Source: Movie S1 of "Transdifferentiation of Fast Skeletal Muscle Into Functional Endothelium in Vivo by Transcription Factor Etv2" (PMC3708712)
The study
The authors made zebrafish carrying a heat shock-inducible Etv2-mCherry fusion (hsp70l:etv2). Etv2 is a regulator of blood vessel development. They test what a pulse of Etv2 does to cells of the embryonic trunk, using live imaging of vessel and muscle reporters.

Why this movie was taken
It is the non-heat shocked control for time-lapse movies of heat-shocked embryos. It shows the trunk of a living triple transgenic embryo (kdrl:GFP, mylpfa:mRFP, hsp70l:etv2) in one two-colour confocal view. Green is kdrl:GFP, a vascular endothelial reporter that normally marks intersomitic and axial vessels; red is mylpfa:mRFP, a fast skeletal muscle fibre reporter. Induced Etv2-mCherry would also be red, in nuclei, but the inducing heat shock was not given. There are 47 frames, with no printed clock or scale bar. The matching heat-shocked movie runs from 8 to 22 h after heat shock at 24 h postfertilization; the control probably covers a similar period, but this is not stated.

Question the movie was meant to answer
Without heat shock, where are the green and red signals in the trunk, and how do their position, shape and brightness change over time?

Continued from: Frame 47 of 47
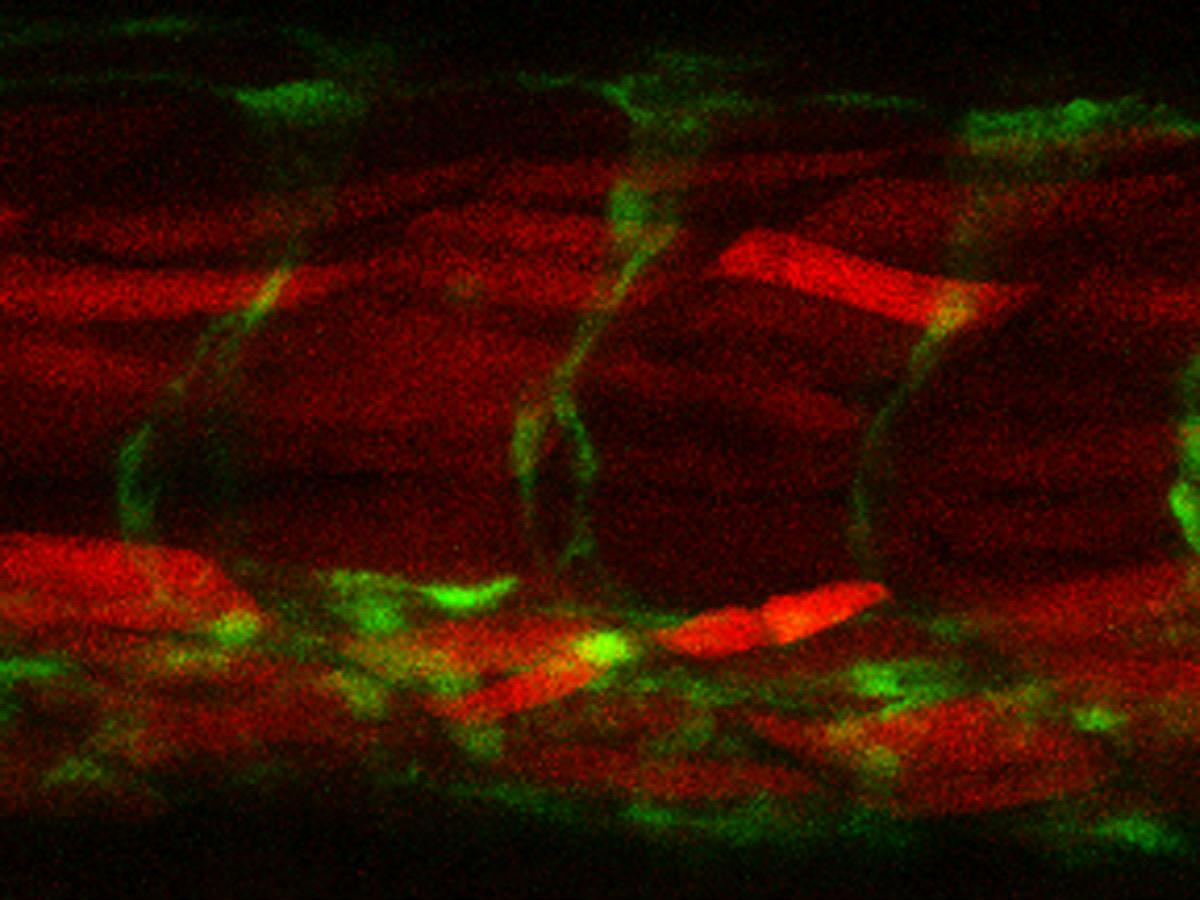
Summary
Endothelial cells complete and remodel the trunk's intersomitic vessels beside differentiating fast muscle. In other zebrafish work, VEGF draws sprouts up the somite boundaries; here, in frame 1, they have already formed T-shaped dorsal junctions joined by thin bridges. The network then gains cells while staying connected. A dorsal cell probably divides in frames 2–6, another divides most clearly in frames 9–11, a third probably does in frames 13–17, and an axial cell perhaps does in frames 25–28. Cells also move: in frames 7–12 two bodies leave the dorsal junctions and travel down far stalks, a neighbour climbs in frames 12–17, and a thin near-side bridge fills by frame 14. From about frame 17, rearrangement dominates. Paired GFP edges persist in one stalk from about frame 33 to 44, fitting an opening lumen, but no continuous channel or flow is seen. The late fading of that stalk fits a change in depth better than regression.

The followed muscle fibres stay elongated as vessels and muscle drift together. Their mylpfa:mRFP rises about 1.5- to 2.5-fold by frame 22, fastest in the first frames and in dorsal and ventral fibres alike, then levels off and dips slightly late. Elapsed hours cannot be assigned without a clock; the heat-shocked movie also has 47 frames, which would mean about 18 minutes per frame if both were taken alike.

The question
The movie answers this clearly for the main contrast. kdrl:GFP marks intersomitic vessels, dorsal anastomoses and axial vessels, whose cells change shape within a kept layout; its brightness declines slowly through the movie, most in the dorsal vessels. mylpfa:mRFP marks elongated segmental fibres and brightens throughout the trunk before levelling off. Mixed signal lies mainly where vessels cross fibres, and no followed fibre convincingly gains GFP or loses its form. No nuclear mCherry pattern is evident, whereas nuclei stand out at the start of the heat-shocked movie, in which many fibres later gain GFP and intersomitic vessels fragment. Weak leak in bright muscle could still be hidden. Depth, bleaching, passage of vessels out of view and missing timing limit brightness comparisons.

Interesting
1. Endothelial cells apparently divide (frames 2–6, 9–11, 13–17) and travel in both directions inside connected vessels, so growth need not break the anastomosis. I am fairly confident of the second division and of the movements in frames 7–12, less of the others. A nuclear endothelial reporter with a junction marker would confirm divisions and continuity.

2. mylpfa:mRFP rises in the same tracked fibres while GFP does not, so fibres are probably still accumulating a stable reporter in normal development. Confidence is moderate, because depth or detection could contribute and the brightest fibre nears the display limit. Full z-stacks with a constant reference label would separate these.

3. A faint mixed GFP patch stays within the muscle between the second and third vessel pairs, from frame 1 to 47, moving with the fibres and dimming by about a third. A second, rounder GFP body at a ventral fibre's end instead brightens from frame 22. Either could be a cell at another depth or weak reporter expression in muscle, and the first could also be autofluorescence. I am confident that they persist, not of their identity. Spectral imaging, siblings lacking kdrl:GFP and three-dimensional membrane labelling would distinguish these; it matters when scoring GFP-positive muscle after induction.

